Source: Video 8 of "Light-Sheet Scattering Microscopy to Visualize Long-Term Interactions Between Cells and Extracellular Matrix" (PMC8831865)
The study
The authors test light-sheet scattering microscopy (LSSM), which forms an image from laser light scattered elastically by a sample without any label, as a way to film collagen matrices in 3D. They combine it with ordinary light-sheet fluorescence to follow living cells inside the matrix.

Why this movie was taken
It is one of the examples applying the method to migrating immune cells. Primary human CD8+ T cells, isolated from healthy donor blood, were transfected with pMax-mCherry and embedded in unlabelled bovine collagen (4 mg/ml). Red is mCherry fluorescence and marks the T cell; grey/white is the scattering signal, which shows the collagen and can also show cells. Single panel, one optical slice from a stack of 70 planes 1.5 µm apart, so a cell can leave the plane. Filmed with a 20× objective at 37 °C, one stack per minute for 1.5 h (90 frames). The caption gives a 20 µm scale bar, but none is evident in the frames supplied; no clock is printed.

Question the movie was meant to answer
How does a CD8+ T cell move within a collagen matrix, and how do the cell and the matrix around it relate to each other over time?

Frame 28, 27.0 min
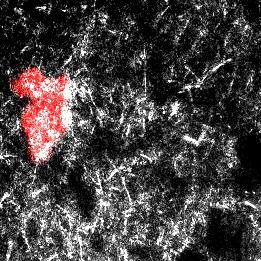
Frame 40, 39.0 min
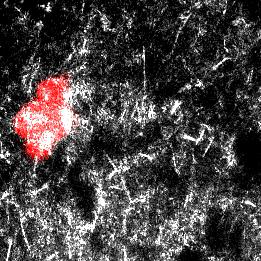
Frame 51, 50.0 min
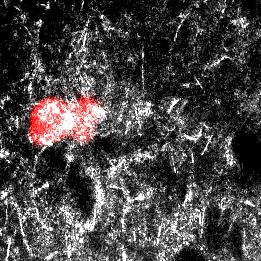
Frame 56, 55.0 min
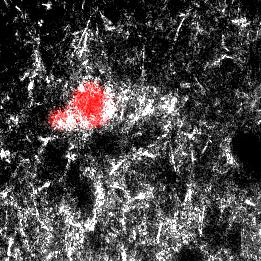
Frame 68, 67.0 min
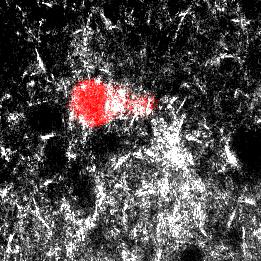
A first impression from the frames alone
A clear, round compartment appears within about three minutes and then stays stable for over twenty. Seen: at 50 min most of the cell is mottled with scattering and no large clear zone is obvious. By 53 min a compact, round, evenly mCherry-filled, scatter-poor bulb is present, and it stays nearly spherical and in place until about 76 min. Established knowledge: pressure-driven blebs usually retract within minutes, so this is too long-lived for an ordinary bleb. T cells have a large nucleus, yet no comparable clear body was visible earlier in this slice. Inference: it is either the nucleus popping through the waist into the plane, or a stabilised swollen lobe. The two imply different mechanics.

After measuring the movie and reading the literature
Clear round body, perhaps nucleus, parks in pore
In one filmed T cell that squeezed from one collagen gap into the next, a round, weakly scattering region appeared within about four minutes and stayed put for about 25 minutes; it may simply be the nucleus arriving with the cell body, but nothing in the movie labels the nucleus and other parts of the cell looked just as clear.

What could not be tested comes first. There is no nuclear marker and only one slice; the only figure of this experiment, Supplementary Fig 2B, could not be opened. In neither of the two waist passages could a clear body be followed (0 of 2). Everything below is one event in one cell.

A CD8+ T cell spends the first half of the movie in one region of the gel, then pushes to the right. Beyond the waist, the first reader saw a round, clear, long-lived compartment. The pixels support that much. Scatter at the site falls from about 128 to 61 between frames 51 and 56 while red rises, and stays at 47-75 to frame 79. The core hardly moves for about 25 minutes. It is smoother and dimmer than the rest of the cell, but brighter than the hole left afterwards.

Three parts of the description need correcting. The lobe was mottled first and cleared later. The core more than doubled in area. And dim zones existed earlier: at the front in frame 1, in frames 16-25, as an interior spot in frames 39-43, and as a strip at the margin of the old body in frames 52-53.

On the other side of the waist, the old cell body drained from 1968 px to nothing between frames 50 and 60. The bulb is therefore the main cell body arriving in a new pocket, not a side bud. A large nucleus should then lie in the widest part, unless it is out of plane. On that inference the nucleus is the leading explanation, at about 55%; a bleb is unlikely.

Against it, leading lobes are equally dim, and at frame 79 a front clear zone coexists with the bulb core. Neck brightness is partly collagen: it stays at 125-146 after the cell leaves, against 57-71 before, while the vacated pocket is nearly dark. A cell filling a fibre-free pocket might look clear for that reason alone. Movie 7's one cell shows two brief, similar bulbs, which fits either account; the long stay does not repeat.

The paper's text presents this movie as channel expansion and mentions no clear body. Nuclear squeezing of labelled nuclei in primary human CTLs in dense collagen is already published (PMC8416057). What is left is a label-free example, identity untested. A nuclear dye, with the z-stack at frames 44-56 and 76-82, would settle it.

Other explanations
1. Organelle-poor cytoplasm in a rounded cell-body lobe (about 20%). For: similarly dim front lobes in frames 1, 16-25 and 79-89, and two clear zones at once in frames 76-79. Against: the lobe was mottled before it cleared, and with the old body empty the nucleus would have to lie in the neck or out of plane.
2. Optical or partial-volume effect: a cell filling a fibre-free pocket looks clear, a thin neck is brightened by collagen in the sheet (about 18%). For: the pocket is at about 15 after exit; neck scatter (x 112-128) is 57-71 before the cell, about 200 with it and 125-146 after it leaves; Movie 7 has a similar bulb/neck contrast. An unlabelled bright object passing on the right in about frames 58-74 may also add to the neck signal (seen). Against: neck scatter with the cell exceeds both empty states; a bright mottled body filled the first pocket in frames 46-53, yet left a dark hole; in Movie 7 frames 53-55 a dim strip also lies inside the narrow channel.
3. Movement in z bringing another part into the slice (about 6% as sole cause). For: single slice. Against: the transfer is continuous in plane and nearby fibres stay put (kymograph).
4. Pressure-driven bleb (about 1%). Against: 25-min stay, and it was not clear on expansion.
None of the four was tested directly.

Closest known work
NEAREST, passages opened: PMC8416057 (shares the Saarland/CIPMM and INM affiliations). Primary human CTLs with H2B-GFP and LifeAct-mRuby in collagen, by light-sheet: nuclei become hourglass-shaped, more often in dense (4-5 mg/ml) collagen; velocity correlates with nuclear deformability. Same: cell type, density, light-sheet. Different: nucleus labelled. What is left as new: only a label-free, roughly 25-min stay of a clear body in one cell, identity untested.
PMC12307229 (passages opened): in dense gels dendritic cells more often put the centrosome ahead of the nucleus. It would fit a clear body behind bright material, but here neither nucleus nor organelles are labelled.
Abstracts only: PMC4328143, stable-bleb cells in zebrafish, fast and persistent, unlike this parked bulb; PMC9090490, run-and-stop T-cell shapes in 3D; PMC10081331, label-free scattering of the nuclear envelope by another optical method.
No paper opened tests how a T-cell nucleus looks in light-sheet scattering.

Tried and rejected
Rejected: duplicated frames and global display change; ordinary bleb inflation.
Came out against the nuclear reading: following a clear body through the waist failed in both passages (frames 44-52; frames 77-83); low scatter as a nuclear marker failed its control (equally dim leading lobes, and two clear zones together in frames 76-79); a dim strip remained in the old body in frames 52-53.
Ambiguous: Movie 7, 31-px minimum scatter 38-45 at frames 33-35 and 33 at frame 56, background 55-61; it supports recurrence but also the empty-pocket explanation, and even lower values (22) occur as that cell moves into the wide channel (frame 57).
Could not be run: nuclear marker, z-planes, mCherry concentration (saturation), the Supplementary Fig 2B image.

